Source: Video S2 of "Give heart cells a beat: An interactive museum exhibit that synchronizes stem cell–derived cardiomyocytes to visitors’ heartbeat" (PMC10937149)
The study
The authors built an exhibit around live human cardiomyocytes made from induced pluripotent stem cells (WTC line, healthy male donor). A visitor grips a handlebar heart rate sensor; for each heartbeat detected, a carbon electrode in the culture plate delivers an electrical pulse (normally biphasic, 10 V, 10 ms). When nobody uses the exhibit, the cells are not externally paced.

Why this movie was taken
It is an example of the live microscope image projected for visitors. The single view shows cultured cells on a Zeiss Axiovert 200M with an environmental chamber (normally 37°C, sometimes lowered to 35°C). No fluorescent marker is described for this view. The black band below carries the exhibit's changing visitor instructions; these are prompts, not measurements. The paper does not say when the handles are held during this clip. No clock, scale bar or frame interval is given, and many of the file's frames are repeats.

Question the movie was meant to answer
What do the cells do over the clip, is any movement regular and shared across the field, and does it change as the on-screen instructions change?

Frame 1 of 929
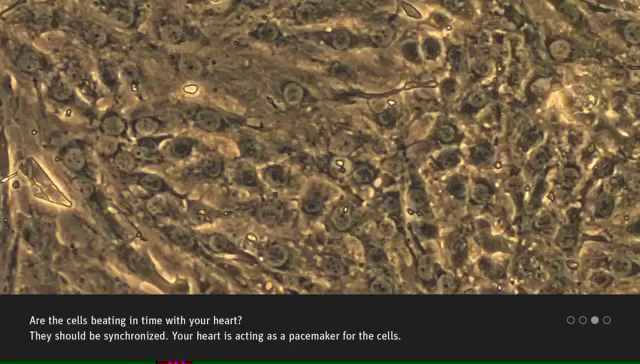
Human cardiomyocytes form a crowded, nearly continuous sheet here, the arrangement that lets a beat pass from cell to cell. With no label described, the contrast comes from cell thickness and refraction: round nuclei, many with dark nucleoli, sit in granular cytoplasm, and neighbours abut with few gaps. Toward one side the cells are long and run in parallel strands; these may be aligned myocytes or fibroblast-like cells, which shape alone cannot settle. Sarcomeres are not resolved.

In cardiomyocytes generally, depolarization opens L-type calcium channels, the entering calcium triggers further release from the sarcoplasmic reticulum, and myosin pulls on actin until calcium is pumped away. Gap junctions carry the depolarization onward, so a coupled sheet twitches nearly together. Stem-cell-derived myocytes are immature and usually fire on their own; an electrode pulse takes over when it reaches excitable cells before their next spontaneous beat.

The clip therefore probes whether contraction is regular and shared, and whether its rhythm changes as the prompts change. The current prompt says the cells should follow the visitor's heart, but that is an expectation, not evidence of pacing. The cells look spread and attached, but one still frame cannot show whether they are relaxed or mid-contraction, or beating at all.

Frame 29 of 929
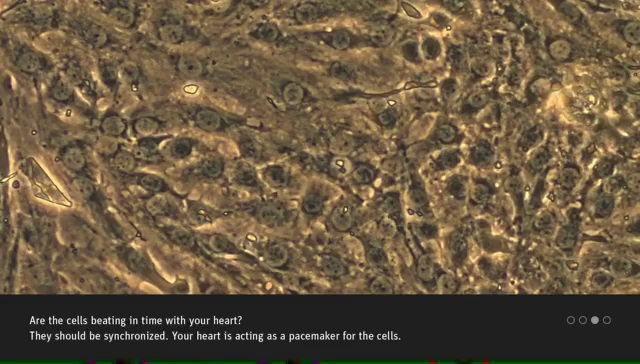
The sheet makes one complete twitch in this interval and then rests. Nuclei and cell borders start to move at about frame 5, stay displaced from roughly 7 to 11, are half-way back by 13 and hold still from about 19 to 29. The first frame, whose state I left open, therefore caught the cells relaxed, just before the pull.

The displacement is tiny, on average a few percent of a nuclear diameter, because the cells are attached and pull against their neighbours. It is shared: the parallel strands move along with the packed cells, while a sharp-edged refractile body lying among the strands stays put. Neighbouring groups move in different directions, so local shortening fits better than stage drift or slow crawling.

The return reflects calcium being pumped back into the sarcoplasmic reticulum and out of the cell, myosin releasing actin, and elastic attachments restoring cell shape. One twitch gives neither a rhythm nor proof of pacing, and the prompt has not changed.

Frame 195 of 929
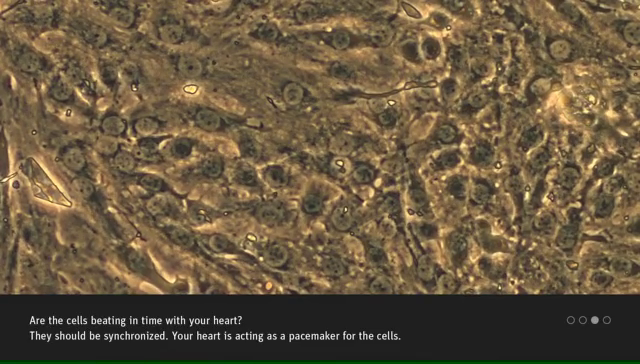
The sheet beats repeatedly, and the rhythm is fairly regular. Since the first twitch the cells have shortened six more times, starting near frames 33, 63, 88, 113, 141 and 170. Successive starts lie about 24 to 30 frames apart. In a typical beat the nuclei and borders reach full displacement in about four frames, return over the next ten or so, and then rest until the next pull. By frame 195 every cell is back beside the same neighbours, so this is reversible shortening with no migration or detachment.

The fast pull and slower return fit a calcium transient that quickly engages myosin and is then cleared more gradually. The motion is also shared. Packed cells, the middle of the sheet and the long strands all begin within about two frames of one another, as expected if gap junctions carry one excitation through the sheet, or if one pulse reaches all the cells. Some strands may still be non-contractile cells tugged by their neighbours.

A regular beat could come from a spontaneous pacemaker group or from the electrode; movement alone cannot tell which, and the prompt is unchanged.

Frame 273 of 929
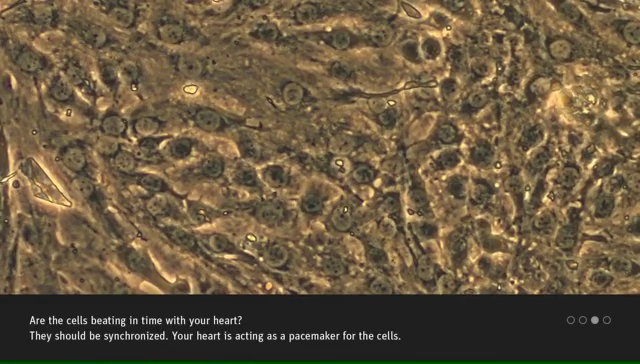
The myocytes continue to twitch, then show an unusually long gap before the next pull. Two more beats start near frames 199 and 224, on the earlier rhythm, and each has relaxed within about 14 frames. From about 241 to 267 the sheet then sits almost perfectly still. At 271 to 273 nuclei and borders begin to move again, so frame 273 catches the upstroke of a new contraction, nearly 50 frames after the last one began.

If the gap is real, one excitation was late or missed, and the cells spent longer in diastole with calcium low. The alternative is that the recording stalled: successive frames in this stretch are nearly identical, and repeated frames also occur at the height of the beat near 228, where living cells should be moving. A beat could therefore be hidden here.

The long strands shift with the packed cells in both clear beats, so the movement still spans the field. With the prompt unchanged, pacing and spontaneous firing remain indistinguishable.

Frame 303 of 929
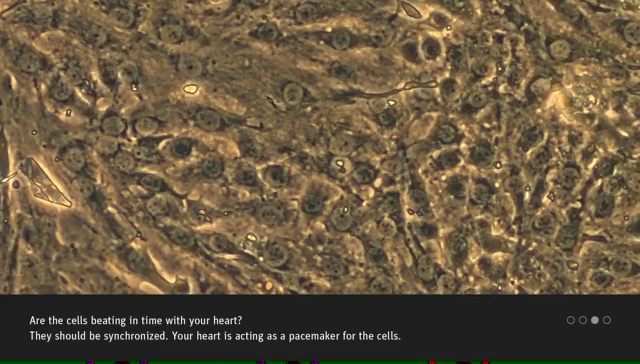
The contraction that began at frame 273 becomes the largest yet, and the whole sheet takes part. Displacement peaks at 275, about one and a half times the average of the earlier beats. It is half reversed by about 283 and essentially gone by 297, with every neighbour back in place. At the peak the borders beside several nuclei are brighter and more curved, as expected if shortening cells thicken and steepen their edges. The long strands are displaced too, and cells beneath the refractile mound are pulled so that its edge shifts.

A stronger pull after a longer rest has a plausible cause: more time for the sarcoplasmic reticulum to refill and its release channels to recover, so that more calcium reaches the myofilaments. Monolayers of such myocytes have been reported to pull less when driven faster [PMC7511828], which points the same way. That reading depends on the preceding gap being real rather than a stalled recording.

The release fits calcium reuptake and extrusion, with stretched elastic elements restoring cell length. The unchanged prompt still cannot separate pacing from spontaneous firing.

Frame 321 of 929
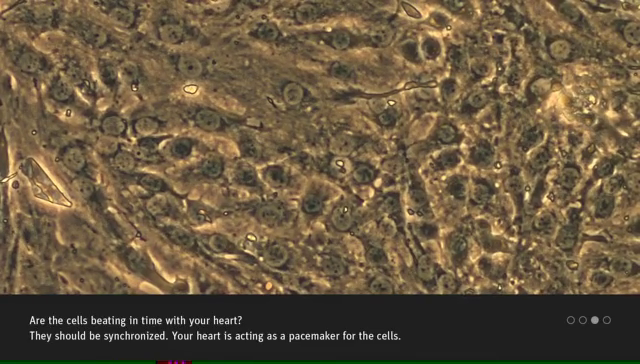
The sheet completes another ordinary twitch and is back in diastole by frame 321. Nuclei and borders start to move at about 305, stay fully displaced from 307 to 311, and return by 319 to 321 to the positions they held at 303. The pull is smaller than the strong one at 275 but matches the earlier run of beats, so it is well above image flicker.

It starts about 32 frames after the previous contraction, close to the earlier spacing of 24 to 30, so the long gap before 273 did not begin a lasting slowdown. That fits one dominant trigger that has resumed its rhythm, whether a fast-firing group of myocytes or the electrode.

The long strands move in the same frames as the packed cells. A shared mechanical beat is therefore established, although calcium or voltage recordings would be needed to show that the strands are excited themselves. The prompt is unchanged, so pacing is still untested.

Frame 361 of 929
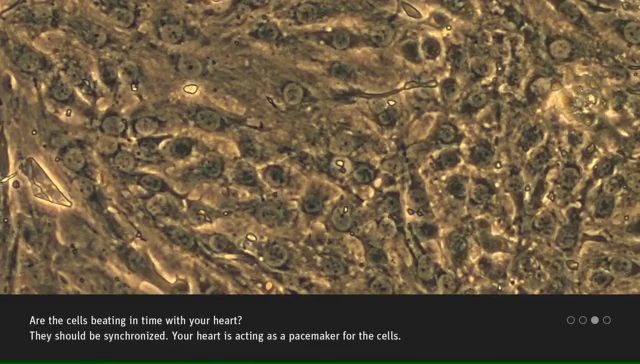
The sheet beats once more on schedule. Nuclei and borders move sharply at frame 331, are furthest from rest at 335 to 337, and return by about 347 to 353. The start comes about 25 frames after the previous one, at the short end of the range seen so far. At 359 to 361 the cells begin to shift slightly again, probably the foot of the next contraction.

The size matches the earlier ordinary beats, so calcium release and cross-bridge force look similar from cycle to cycle. Beat spacing varies by several frames either way, which suits spontaneous immature myocytes but would also suit a visitor's naturally variable pulse. Unevenly repeated frames add some of that scatter.

Packed cells and long strands again move together, with neighbouring groups pulled in different directions, as when many attached cells shorten at once. There is no sign of lost excitability or failed beats. The unchanged prompt says nothing about whether pulses are arriving.

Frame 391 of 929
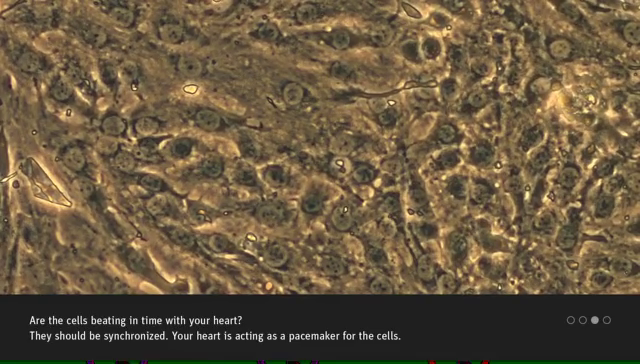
The contraction that was starting at frame 361 develops into a full beat. Nuclei and curved borders reach their greatest displacement at 363 to 365, are more than half-way back by 371, and rest from about 377 to 389. At 391 the cells are moving again, so this frame catches the upstroke of the following beat.

The two starts are about 31 and 30 frames after their predecessors, which keeps the rhythm going. A calcium transient probably engages myosin for only part of each cycle; the cells then spend about half of it in diastole, long enough for the sarcoplasmic reticulum to reload.

The long strands move with the packed cells, and all the contacts survive each pull, so there is no sign of injury. With the same prompt on screen, the steady beat is compatible with electrode pulses but does not require them.

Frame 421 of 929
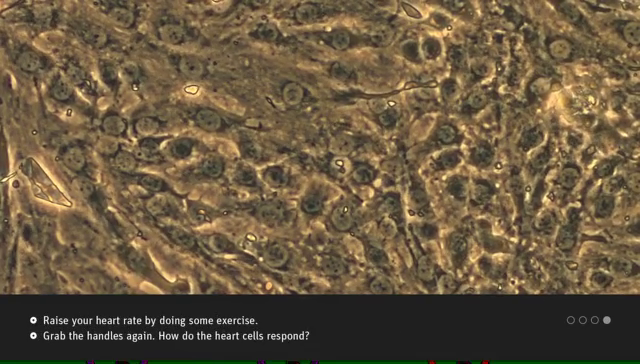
The sheet keeps its rhythm across the change of prompt. The beat that began at frame 391 peaks at 393 to 395; the cells are still displaced at 397 and have relaxed by about 405. Between 405 and 407, while they rest, the prompt changes to ask for exercise and a renewed grip. The next contraction starts on time at about 419, some 28 frames after the previous one, and frame 421 shows the sheet near full shortening.

If the visitor has let go, external pulses stop and the next beat depends on the myocytes' own slow depolarization. In paced heart tissue, that automaticity can pause briefly after faster driving. No such pause appears here. Either the pulses continued, or spontaneous firing took over at much the same rate, or the cells had been firing on their own all along.

The size and field-wide spread of the beat look unchanged too. One cycle after a text change is too little to judge a response.

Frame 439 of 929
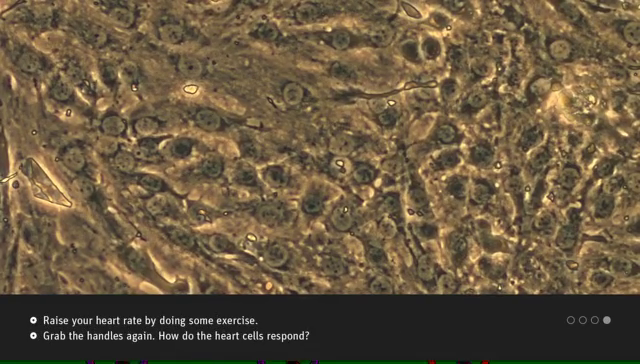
The myocytes relax from the contraction seen at frame 421 and then rest. Nuclei and borders are about half-way back by 427, linger there until 431, and are at their resting positions from 433 to 439. The long strands return with them. A new beat has not begun by 439, but only about 20 frames have passed since the last one started, so none is overdue.

At this point calcium is probably low and few myosin heads are bound to actin, while the membrane drifts back toward threshold or waits for the next pulse. The plateau near 427 to 431 may be a slower late phase of relaxation, but nearly repeated frames there could exaggerate it.

The sheet returns to the same arrangement as before the prompt change, with contacts and spreading intact. The exercise prompt does not show whether anyone is gripping the handles, so this is no test of pacing.

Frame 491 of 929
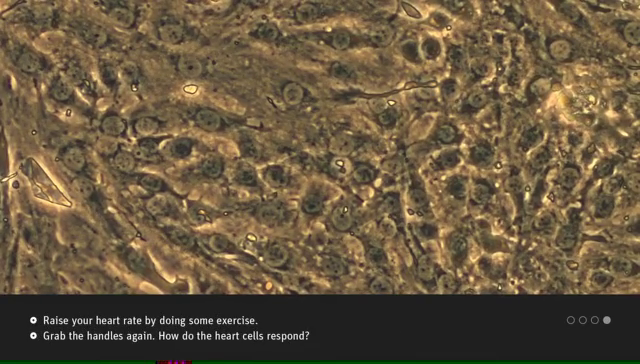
The sheet beats twice in this interval and rests at its end. Contractions start near frames 443 and 470 and peak near 445 and 473. Both have relaxed within about 15 frames, and the cells hold still from 485 to 491. They match earlier beats in size, and the long strands move with the packed cells both times.

The intervals of about 24 and 27 frames sit at the short end of the range under the first prompt, but do not go below it. A visitor whose heart had sped up, with pulses capturing the cells, should shorten the interval clearly and keep it short; two such cycles do not show that. Spontaneous firing or continued pacing at the earlier rate would look the same.

Cells return to the same neighbours after each pull, with no rounding or retraction, so each calcium rise is being cleared and no contracture is building up.

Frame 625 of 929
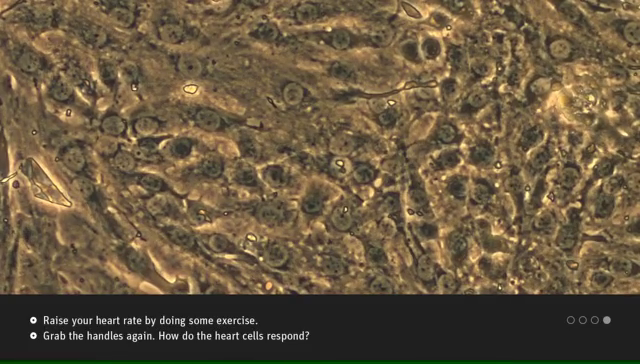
The sheet goes on beating under the exercise prompt, with no increase in rate. Contractions start near frames 499, 532, 563 and 597, each a full field-wide pull followed by relaxation, and slight movement at 623 to 625 suggests that another is beginning. The intervals of about 29, 33, 31 and 35 frames are, if anything, longer than most of those before.

Slightly larger displacements accompany these longer intervals. More time in diastole could let the sarcoplasmic reticulum load more calcium for the next release, although uneven frame repeats make both spacing and peak size approximate.

The cells return to the arrangement they had at 491, still spread and touching the same neighbours. If a visitor with a raised pulse were driving the sheet, the intervals should shorten, so these frames do not show that response. Nobody may be holding the handles, the pulse may not have risen, or the pulses may not be capturing the cells; the movie cannot separate these.

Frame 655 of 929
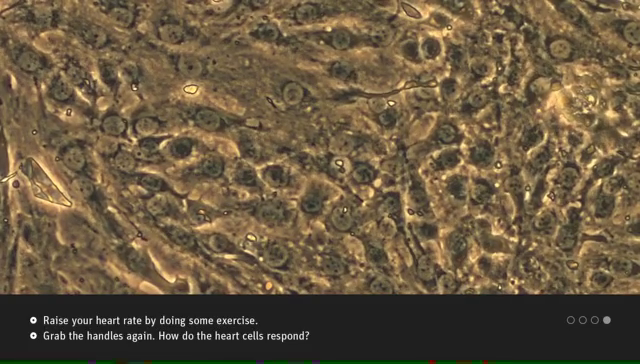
The myocytes complete one beat and start another. The movement beginning at frame 625 becomes a full contraction by 627 to 629, relaxes by about 641, and leaves the sheet at rest until 651. Nuclei and borders move again from 653, and by 655 most of the displacement has developed. The crisper, brighter edges in the middle of the sheet at 655 therefore belong to a real pull, which also moves the packed cells and the long strands.

The two starts are about 28 frames apart, and the one at 626 follows its predecessor by about 29, back near the average spacing under the first prompt. Edge brightening during the upstroke fits cells thickening as they shorten at nearly constant volume.

The rhythm and the reversible return show that excitation still leads reliably to calcium release and contraction. The exercise prompt persists without a visibly faster beat.

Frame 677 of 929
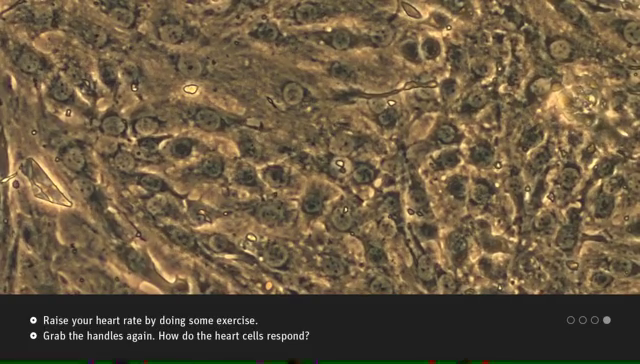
The contraction under way at frame 655 is confirmed: the sheet reaches full shortening near 659 and then relaxes. Nuclei and borders are more than half-way back by 663 to 665 and rest from about 667 to 677, with the packed cells, the refractile mound and the long strands all returning to their earlier places.

This is the same brief pull and slower release as before, in which calcium binds troponin, myosin engages, and reuptake then lets the stretched elements recoil. The beat is of slightly less than average size, within the ordinary scatter, so nothing suggests fading contractility.

No further beat starts by 677, which is expected only some 24 frames after the last one began. Neighbouring cells stay in contact, without contracture. The exercise prompt is unchanged and the rate has not visibly risen.

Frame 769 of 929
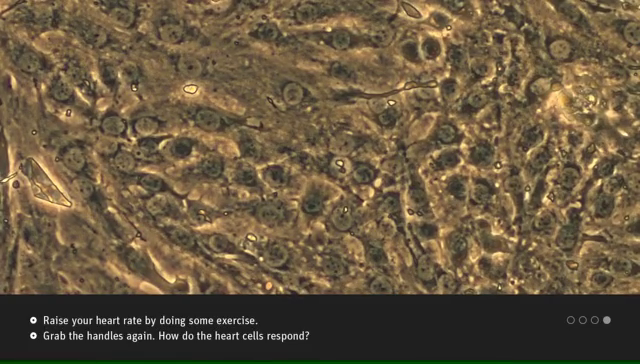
The sheet beats three more times and is at rest in frame 769. Contractions start near frames 681, 708 and 738, peak within about five frames and relax fully. The intervals of about 27, 28 and 29 frames form the steadiest stretch of the clip so far. Around the refractile mound on the packed side, probably piled-up cells or debris, the cells are drawn together in each beat and the mound shifts with them, so force is being transmitted through the crowded layer.

Such even timing points to one dominant trigger and reliable propagation, either a spontaneous pacemaker group or regular pulses. The last beat seems to hold partly shortened until about 751, but nearly repeated frames there could stretch its apparent duration.

After each pull the sheet returns to its arrangement at 677, with the long strands in place. The cells have neither crawled apart nor gone into contracture. The rate remains close to that under the first prompt despite the exercise message.

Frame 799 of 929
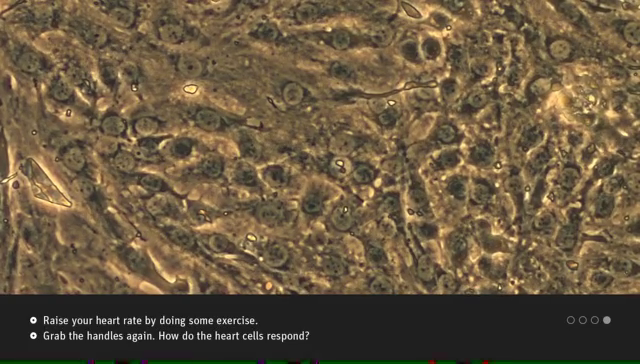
The sheet contracts strongly at the start of this interval and then rests. Nuclei and borders jump out of place just after frame 769, reach their greatest displacement near 775, are half-way back by about 781, and hold still from roughly 789 to 799. The softer, shifted borders near 774 are the peak of this beat. The cells beneath the refractile mound are pulled visibly, and the long strands move at the same time.

The pull starts about 33 frames after the last one and is among the larger in the clip. A longer diastole may have let the sarcoplasmic reticulum store more calcium, as proposed for the strong beat after the gap before 273, although the link between interval and size is loose here.

Relaxation is complete and neighbours remain in contact, with no contracture or retraction. The exercise prompt persists, yet this interval is longer than usual, opposite to what capture by a faster pulse would produce.

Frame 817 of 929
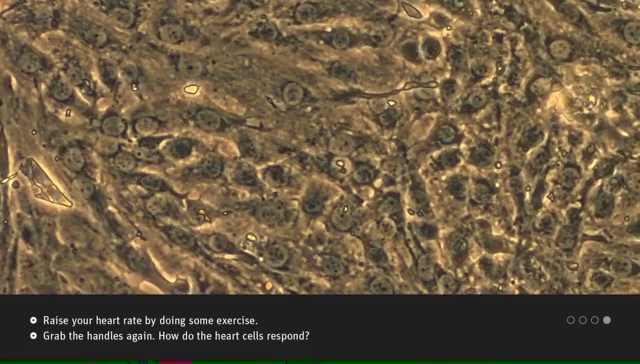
The sheet begins another beat and is still relaxing at frame 817. The cells stay at rest until about 803, then nuclei and borders move together near 805. They remain displaced through 811 and are only partly back by 817. The change in border brightness around 808 thus accompanies real displacement of neighbouring nuclei, the cells under the refractile mound and the long strands.

The start comes about 34 frames after the previous one, so the cycle has lengthened slightly for two beats in a row. Slower pacemaker depolarization, a slower visitor pulse or slight cooling could each do this; in other cultures of these myocytes, lower temperature slows spontaneous beating [PMC10098744]. Uneven frame repeats could also contribute, so two cycles prove little.

The cells stay spread and joined to the same neighbours. Under the unchanged exercise prompt the beat is shared but not faster, and whether pulses reach the cells is unknown.

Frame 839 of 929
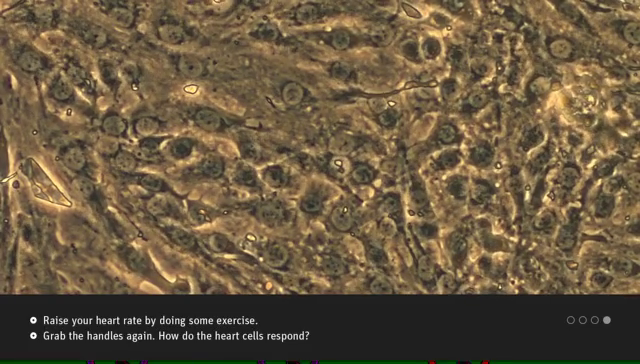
The sheet finishes relaxing, rests, and then contracts again at the end of the interval. Nuclei and borders return from the last pull by about frame 825 and hold still through 837. At 839 they are already strongly displaced across the field: beneath and beside the refractile mound, in the middle of the sheet and along the long strands. The upstroke takes no more than about two frames.

Calcium has probably just risen nearly everywhere at once, with myosin shortening and thickening the cells and dragging their nuclei. So fast and widespread a start fits gap-junction conduction through a coupled sheet, or simultaneous excitation by a pulse; it does not fit cells twitching independently.

This start is again about 34 frames after the previous one, so the slightly slow rhythm continues. Contractility is clearly intact under the exercise prompt, but the movement still cannot separate spontaneous firing from an electrode pulse.

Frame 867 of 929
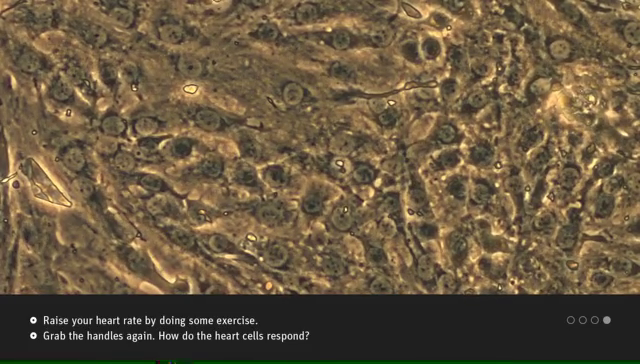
The contraction that began at frame 839 proves to be one of the strongest in the clip, and the sheet then relaxes. Displacement is greatest at 841 to 843 and about half reversed by 849. From 851 to 863 the cells seem to hold slightly short of their resting places, and at 865 to 867 they are almost back. Packed cells, the cells under the refractile mound and the long strands all take part.

An incomplete return could mean slow removal of the last calcium, leaving a few cross-bridges attached. However, frames 851 to 863 are nearly identical and the final step back is abrupt, so a held image is the likelier reason for the apparent delay.

The strong pull followed a longer-than-usual interval, as it did near 275 and 775, which is compatible with fuller reloading of the sarcoplasmic reticulum. Cell contacts stay intact. Under the unchanged exercise prompt the beat remains shared, and no faster.

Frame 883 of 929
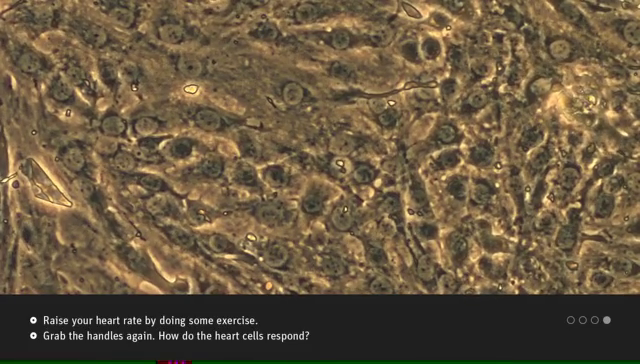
The sheet beats again in this interval. After a slight shift around frame 871, nuclei and borders move quickly at 873 to 875, reach full displacement at 875, and are about half-way back at 883. The packed cells, those under the refractile mound and the long strands share the movement. Borders that looked soft at 867 sharpen and shift together with their nuclei by 875, as in a contraction.

This start is about 35 frames after the previous one, the longest ordinary interval so far, although the nearly repeated frames before 865 make the count uncertain. The pull itself is of ordinary size or slightly weaker, so longer intervals are not always followed by stronger beats.

Calcium is probably falling at 883 as reuptake proceeds and myosin lets go. Contacts are intact, with no sign of contracture. The exercise prompt is unchanged; the sheet is excited and contracting, but the movie does not tell us what triggers it.

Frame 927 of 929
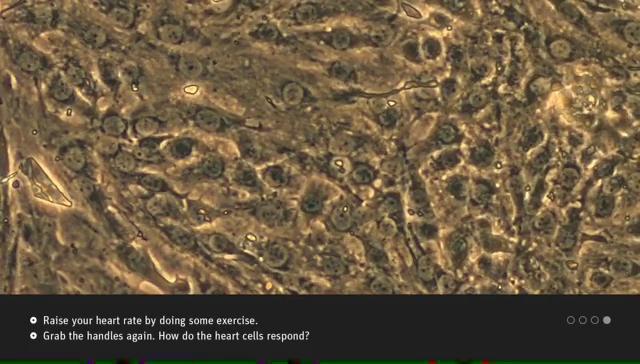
The sheet is contracting as the clip ends. After 883 it relaxes, with the last part of the return held in nearly repeated frames until about 895. It then beats fully from about 900, peaking at 903 to 905, and rests again by 919. At 925 another contraction begins, and frame 927 shows it near its height, with packed cells and long strands displaced together. These two starts come about 28 and 24 frames after their predecessors, so the slower spell around 770 to 873 has ended.

Over the clip the sheet begins 32 visible contractions, 14 before the exercise prompt and 18 after it. Apart from one gap of nearly 50 frames before 273, they are about 24 to 35 frames apart. The average is about 28 frames before the prompt change and 30 after, a difference within the scatter. The rhythm is thus fairly regular and mechanically shared across the field, and the prompt change brings no clear change in it. Whether the trigger is a visitor's pulse or the cells' own pacemaking is not shown. Intact contacts and complete relaxation argue against contracture or gross injury.

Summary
Stem-cell-derived cardiomyocytes turn depolarization into calcium release and actin–myosin pull, then relax as calcium is cleared. Here they form a crowded, attached sheet beside long, parallel strands of uncertain cell type, and the sheet beats throughout the clip. I count 32 contractions, the first starting near frame 5 and the last near 925. In each, nuclei and borders reach full displacement in about four frames, return over roughly ten more, and rest until the next pull. The movement is small, averaging a few percent of a nuclear diameter and reaching about a tenth where it is largest, because the cells pull against their attachments and each other.

The prompt changes between 405 and 407, while the cells are relaxed, and the next beat comes on time near 419. The largest beat peaks at 275, after the longest gap. The cells keep their neighbours and spreading throughout, without contracture or detachment, and the final frames catch them contracting.

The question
The movement is fairly regular. Apart from one gap of nearly 50 frames before 273, starts are about 24 to 35 frames apart. That gap may be a missed beat or a stalled recording, since frames 241 to 267 are nearly identical. The movement is also shared: packed cells, the middle of the sheet and the long strands all begin within about two frames of one another, while a refractile body among the strands stays still. Local groups pull in different directions, so this is not stage drift.

No clear change follows the new prompt. Intervals average 28 frames before it and 30 after it, within their scatter, with a slower spell around 770 to 873. Faster beating, as expected if pulses from an exercised visitor captured the cells, is not seen. Handle use is unknown and frames repeat unevenly, so the movie shows a regular, shared beat but cannot say whether pulses or spontaneous pacemaking drive it.

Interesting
First, the long strands move about as much as the packed cells and at the same time. They may be aligned myocytes, or fibroblast-like cells tugged passively. I am confident of the movement, not of its cause. Calcium imaging followed by troponin T and vimentin staining of the same field could separate these.

Second, the strongest pulls, at 275, 775 and 843, each follow a longer-than-usual interval. Fuller reloading of the sarcoplasmic reticulum could explain this, and monolayers of such myocytes have been reported to pull less when driven faster [PMC7511828]. The link is weak over the whole clip, and the beat at 875 breaks it, so confidence is low. Original-rate video with a calcium dye and logged pulses would test it.

Third, two round, dark nuclei lie close together near the top of the packed region from 1 to 927. A bright line runs between them, which favours two neighbouring cells over one binucleate myocyte, though it could be a halo around a nucleus. Membrane, DNA and troponin staining would decide.

